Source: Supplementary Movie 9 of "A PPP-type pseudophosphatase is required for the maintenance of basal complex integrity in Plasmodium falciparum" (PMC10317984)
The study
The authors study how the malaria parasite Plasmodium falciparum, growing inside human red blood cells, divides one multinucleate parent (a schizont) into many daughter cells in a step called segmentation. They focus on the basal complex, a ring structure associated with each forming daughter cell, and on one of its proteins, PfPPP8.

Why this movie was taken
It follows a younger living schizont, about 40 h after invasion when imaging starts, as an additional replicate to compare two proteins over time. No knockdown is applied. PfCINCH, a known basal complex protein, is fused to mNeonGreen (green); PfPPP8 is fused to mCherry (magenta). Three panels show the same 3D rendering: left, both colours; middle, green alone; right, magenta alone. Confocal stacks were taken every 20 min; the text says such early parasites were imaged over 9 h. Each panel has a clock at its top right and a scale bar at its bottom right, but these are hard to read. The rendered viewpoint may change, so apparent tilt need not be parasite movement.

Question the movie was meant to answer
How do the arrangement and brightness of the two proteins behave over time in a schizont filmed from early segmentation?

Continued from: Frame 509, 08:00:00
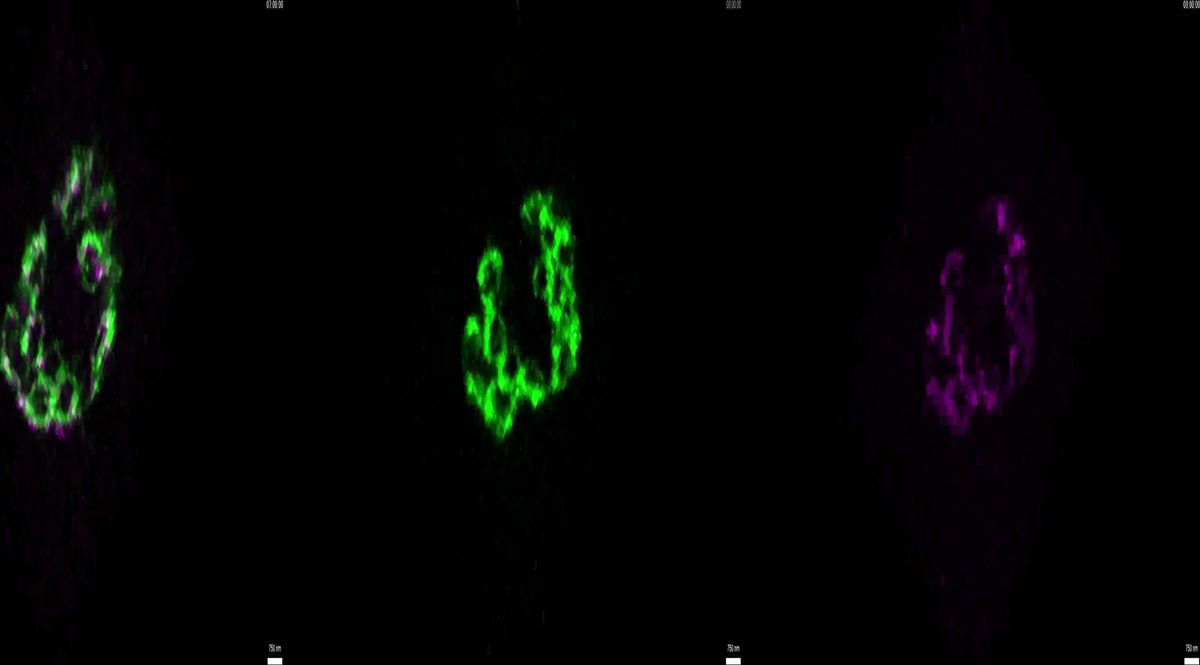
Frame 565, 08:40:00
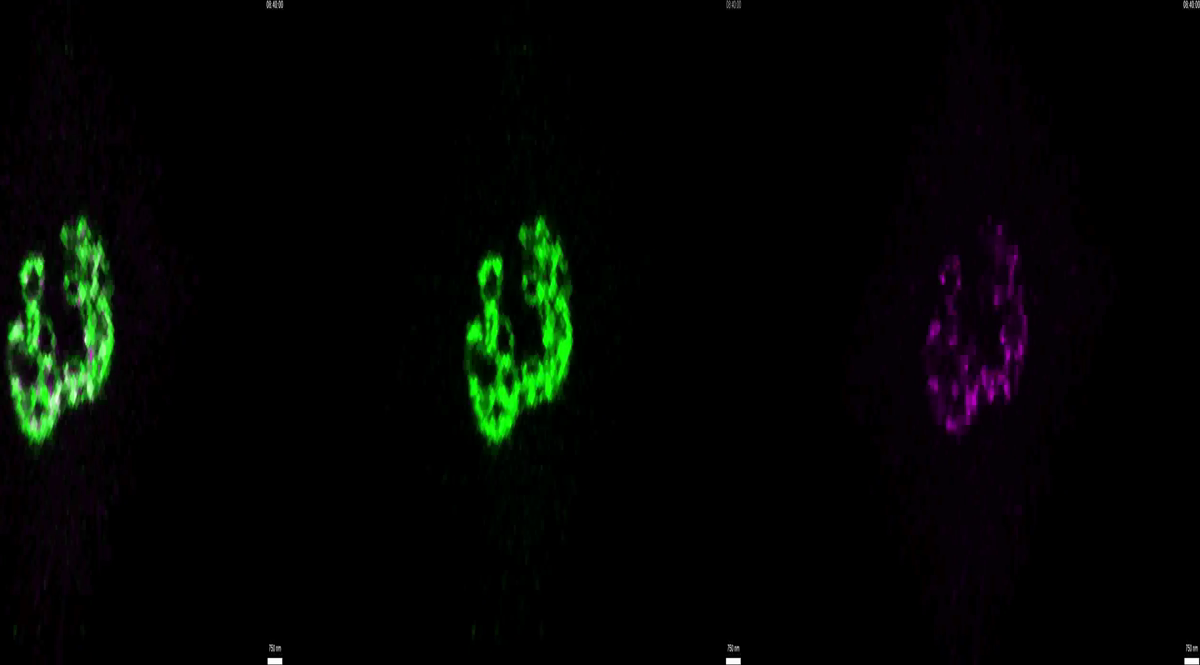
The basal complexes look consistent with the start of contraction, although many are still open. The two-protein view has caught up from 07:00 and shows the same trend: thin-walled, well-spaced PfCINCH loops become crowded and brighter as the labelled shell shortens, mostly by 08:00 and further at 08:20. Individual rings give only weak support. The round ring inside one flank is as open at 08:20 as at 08:00, only turned more face-on, and by 08:40 its outline is broken and partly filled. A ring at the broad end also has a much narrower opening by 08:40. The oval ring at the end of the opposite flank keeps the same opening, so any closure is neither uniform nor complete. PfCINCH is now at the top of the display range over much of the shell, so part of the wall thickening is display, and added protein or a roll could look similar too.

Overlap can now be judged at 08:40: PfPPP8 remains with PfCINCH along both flanks and at the broad end, and it traces much of that oval ring. Its patch near the tapered end has faded, while several spots at the broad end are brighter, so PfPPP8 shows no general rise or loss. No daughter is visibly separating.

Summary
A *Plasmodium falciparum* schizont divides its shared cytoplasm by building a membrane scaffold around each daughter. From other work, a basal complex ring leads each scaffold, widening until about 46 h after invasion and then contracting (PMC11175456). At 00:00 PfCINCH lies in small peripheral patches with barely detectable PfPPP8, as expected of nascent complexes. By 01:40 PfPPP8 has clearly accumulated alongside PfCINCH, and at 02:00 the first candidate rings appear. From 03:40 to 06:20 PfCINCH outlines many dark-centred loops around an unlabelled interior, and PfPPP8 follows many of them unevenly. The loops probably widened as daughters grew, but turning views and 20 min steps prevent tracking of most single rings. PfPPP8 peaks at about 04:20 and then declines, while PfCINCH keeps brightening. By 08:00 to 08:40 the rings are crowded and the labelled shell is shorter. This fits the start of contraction, but the oval ring that can be followed from 07:40 keeps the same opening, so narrowing is not proven. No daughter visibly separates.

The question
The movie answers this partly. The arrangement is fairly clear: both proteins go from scattered peripheral patches (00:00) to shared open rings (04:40), and are still together, if unevenly, at 08:40. The 04:00 turn shows that the complexes form a shell around a dark interior. Their brightness diverges. PfPPP8 starts near background and its brightest signal rises about fourfold to 04:20, with a clear step at 02:20, then falls by roughly 30% by 08:00 and recovers slightly at 08:40. PfCINCH is visible from the start and rises progressively from about 01:20, more than fourfold by the end; the late value is a lower limit because the display saturates. Comparing stacks at each switch, where the view hardly moves, gives the same trends, but these are rendered intensities from one cell. Closure of the rings lies beyond what was seen.

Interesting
PfPPP8 becomes clear after PfCINCH here (01:40 versus 00:00), but this may not be the order of recruitment. In another movie of the study with swapped tags (PfPPP8-mNeonGreen, PfCINCH-mScarlet), PfPPP8 is the clearer protein at the start and PfCINCH is lost in haze. The apparent delay therefore probably owes much to the tags, and confidence in a real delay is low. Tagging both proteins with equally bright, fast-maturing labels would test it.

After 04:20 PfCINCH keeps rising while PfPPP8 declines. Bleaching of mCherry alone is an unlikely cause, because PfPPP8-mNeonGreen also fades late in the swapped-tag movie. In an older schizont with the present tags, PfPPP8 fades to background as the rings contract, before the daughters separate. PfPPP8 probably leaves or is degraded as contraction approaches while PfCINCH stays; confidence is moderate. Photobleaching recovery and per-ring intensities would separate exchange from loss.

PfPPP8 often covers only part of a PfCINCH ring, notably the oval loop at 04:00 to 04:20, and adjoins PfCINCH elsewhere. It may occupy sectors or a separate layer, but confidence is low because the loop's lower part gained faint PfPPP8 at 04:40, and channel offset is possible. Expansion microscopy with aligned channels could resolve this.

